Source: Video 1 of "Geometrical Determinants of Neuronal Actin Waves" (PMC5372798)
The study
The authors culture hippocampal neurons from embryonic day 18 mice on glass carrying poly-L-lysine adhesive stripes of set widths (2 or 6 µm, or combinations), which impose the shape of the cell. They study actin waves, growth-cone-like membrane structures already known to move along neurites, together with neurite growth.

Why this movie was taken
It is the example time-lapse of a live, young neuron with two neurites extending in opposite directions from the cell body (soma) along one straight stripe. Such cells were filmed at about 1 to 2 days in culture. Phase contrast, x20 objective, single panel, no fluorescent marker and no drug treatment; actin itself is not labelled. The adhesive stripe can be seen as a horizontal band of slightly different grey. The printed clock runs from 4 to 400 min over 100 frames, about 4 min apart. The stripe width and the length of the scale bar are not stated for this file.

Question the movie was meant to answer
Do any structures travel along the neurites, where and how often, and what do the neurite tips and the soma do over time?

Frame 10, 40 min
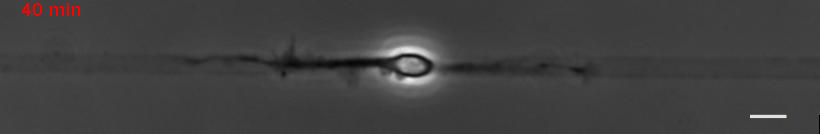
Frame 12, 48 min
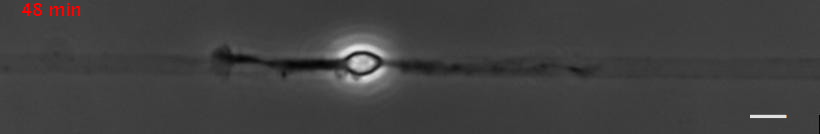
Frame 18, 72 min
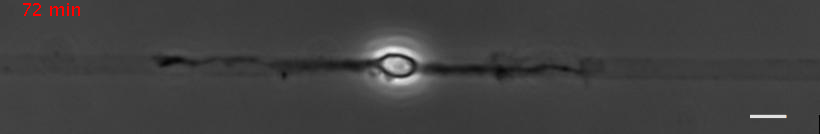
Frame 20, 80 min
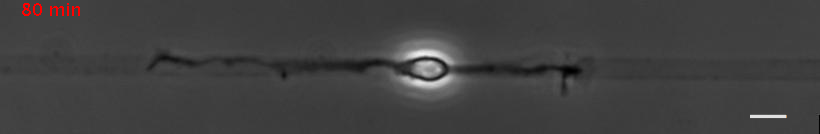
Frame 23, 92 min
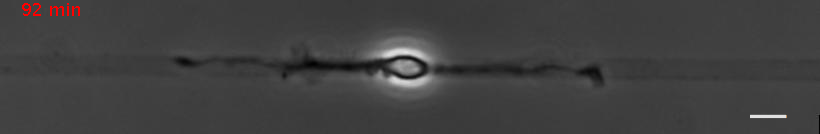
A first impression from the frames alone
Regrowth after each retraction is fast to the old tip position and then slows, as if the tip follows a remembered track. Seen: after losing from about half to more than one soma length before a wave arrives, a tip usually regrows quickly and slows close to its previous farthest point. Examples are A at 36, 48 and 60 min; A at 80, 104 and 116 min; B at 104, 128 and 136-148 min; B at 184, 192 and 196-204 min; and B at 252-264, 284 and 308 min. Small overshoots make the net growth. At 104 min faint material lies ahead of A's dense front, about where the tip had been. Inference: the dense cytoplasm may withdraw while a thin membrane thread, retraction fibre or adhesive residue stays on the stripe and guides rapid refilling. The burst would then be partly reoccupation of old ground and not new growth. A fixed amount of delivered material matching the amount lost is an alternative.

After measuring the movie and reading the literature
Neurite tips rebound to their old position
In one neuron, seven of eight neurite-tip retractions linked to travelling waves were followed by quick regrowth that slowed at or before the tip's old farthest point, a cycle the source paper already plots; whether a track left on the stripe guides the regrowth was not shown.

First, what this movie cannot test: without a membrane label, a conditioned-versus-clean stripe or a force measurement, the cause of tip slowing stays open. All counts come from one neuron with two neurites.

This young neuron sends growth-cone-like waves along both neurites. The tip usually shortens as a wave approaches, the two merge, and it extends again. The first reader proposed that regrowth is quick to the old tip position and slow beyond, as though following a remembered track.

The timing is real. In 7 of 8 retractions the tip was between 2 px short of and 14 px beyond its former farthest point 24 min later; the eighth, a slow slide, ended 11 px short when the movie stopped. Over the seven, speed fell from 6.5 px/min when more than 30 px short to 0.4 px/min around the frontier.

Slowing began 5-27 px before the frontier in 5 of 7 and at it in 2 of 7. A fast/slow switch there predicts held-out events poorly (R2 about 0.3), while a linear fall with distance does better (0.57-0.70). A version flat beyond the frontier does equally well, so a gentler change there remains possible.

Some measurements went against my preferred reading, rebound after a wave. First regrowth steps are of wave order (4.5-9.8 against 5.4-10.0 px/min) but do not follow their own wave's speed (r 0.34, n=6), and second steps are slower in 6 of 6. In B's first run the wave travelled at 7.4 px/min yet the tip covered ground new in the movie at only 2.5-3.8 px/min. That fits easier travel on old ground, but it is one case, and B may already have been retracted when filming began.

Is anything left behind? On-path darkening after occupation is clear in 2 of 5 site tests, both in overlapping parts of B. A weak line lies on A's old path, partly stripe edge. Another apparent trace in B was as dark at frames 1-3. Residue is possible but patchy, and not shown to guide growth.

Regain rises with loss (slope about 0.75, n=7), against strictly fixed delivery per wave, though one small event widens the range.

The source paper describes retraction then spurt and plots what appears to be this cell in Fig. 3B. Figs 1 and S1 do not address refilling. PMC5741660 reports the same cycles and a myosin II dependence of retraction; PMC8257581 shows footprints in epithelial cells.

My reading, about 60% likely, is ordinary wave-driven retraction and rebound toward the former length.

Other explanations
1. Remembered track (thread, retraction fibre, residue), about 0.2 as a main contributor. For: B at 612-634 and 614-630, partly overlapping sites, is 1.5-1.6 grey levels darker on the path after occupation than before (shifted-path null 0.05-0.11 +/- 0.30-0.35); faint on-path line in A after three retractions; shaft path alike before and after in A1 and B2 (r about 0.90); slower advance on new-in-movie ground in B's first run (n=1); speeds near zero just past the frontier. Against: before/after darkening is clear in 2 of 5 site tests only (B 600-610 0.4, B 653-665 -0.3, A 118-130 -1.2); the B line at 565-603 was equally dark at frames 1-3, before B reached it in the movie (5.7 v 5.5; texture r 0.81); other events show poor path match; no sharp speed step. A sub-resolution membrane cannot be excluded at x20.
2. Fixed amount of delivered material, about 0.1. Regain rises with loss (slope about 0.75, n=7; 0.6-0.7 without the small B0 event, n=6) and overshoot varies less than gain (SD 4-5 v 12 px; without B0 3-4 v 6). A strictly constant amount fits worse, but a slope below 1 leaves a partial role.
3. Wave passing its own speed to the tip throughout: not supported beyond the first steps.
4. Artefact, under 0.05: excursions of 45-60 px are seen by eye.

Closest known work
PMC5372798 (source, opened): same cycle, apparently same cell, plotted in Fig. 3B; lacks speed by distance to the old tip.
PMC5741660 (opened at passages), nearest independent paper: waves give retraction/growth cycles without net elongation; the growth cone retracts 15-20 um, merges and advances; myosin II inhibition abolishes retraction. Same refilling of lost ground; no footprint test in the passages read.
PMC8257581 (opened at passages): MDCK cells on 1D tracks leave footprints and turn at the edge of visited ground with small overshoots. Same idea as the track, but whole epithelial cells.
PMC4805541 (opened at passages): waves precede neurite extension, later retraction.
Ruthel and Banker 1999: seen only as a citation.
LEFT AS NEW: only the measurement, in one cell, that slowing is graded and starts short of the old tip in 5 of 7 events.

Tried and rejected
Undrifted temporal-background tracking, false contrast from drift. Threshold 7 on B, jumps on stripe texture. Raw on-path contrast as proof of a thread: stripe edge and pre-existing texture give similar values. Sharp speed step at the frontier: fails leave-one-out at two thresholds. My own earlier statement that the fast phase is largely the wave carrying on: weakened, since first steps do not correlate with wave speed and second steps are all slower. Path similarity as proof of memory: inconsistent. Searches for neurite trails found nothing closer.

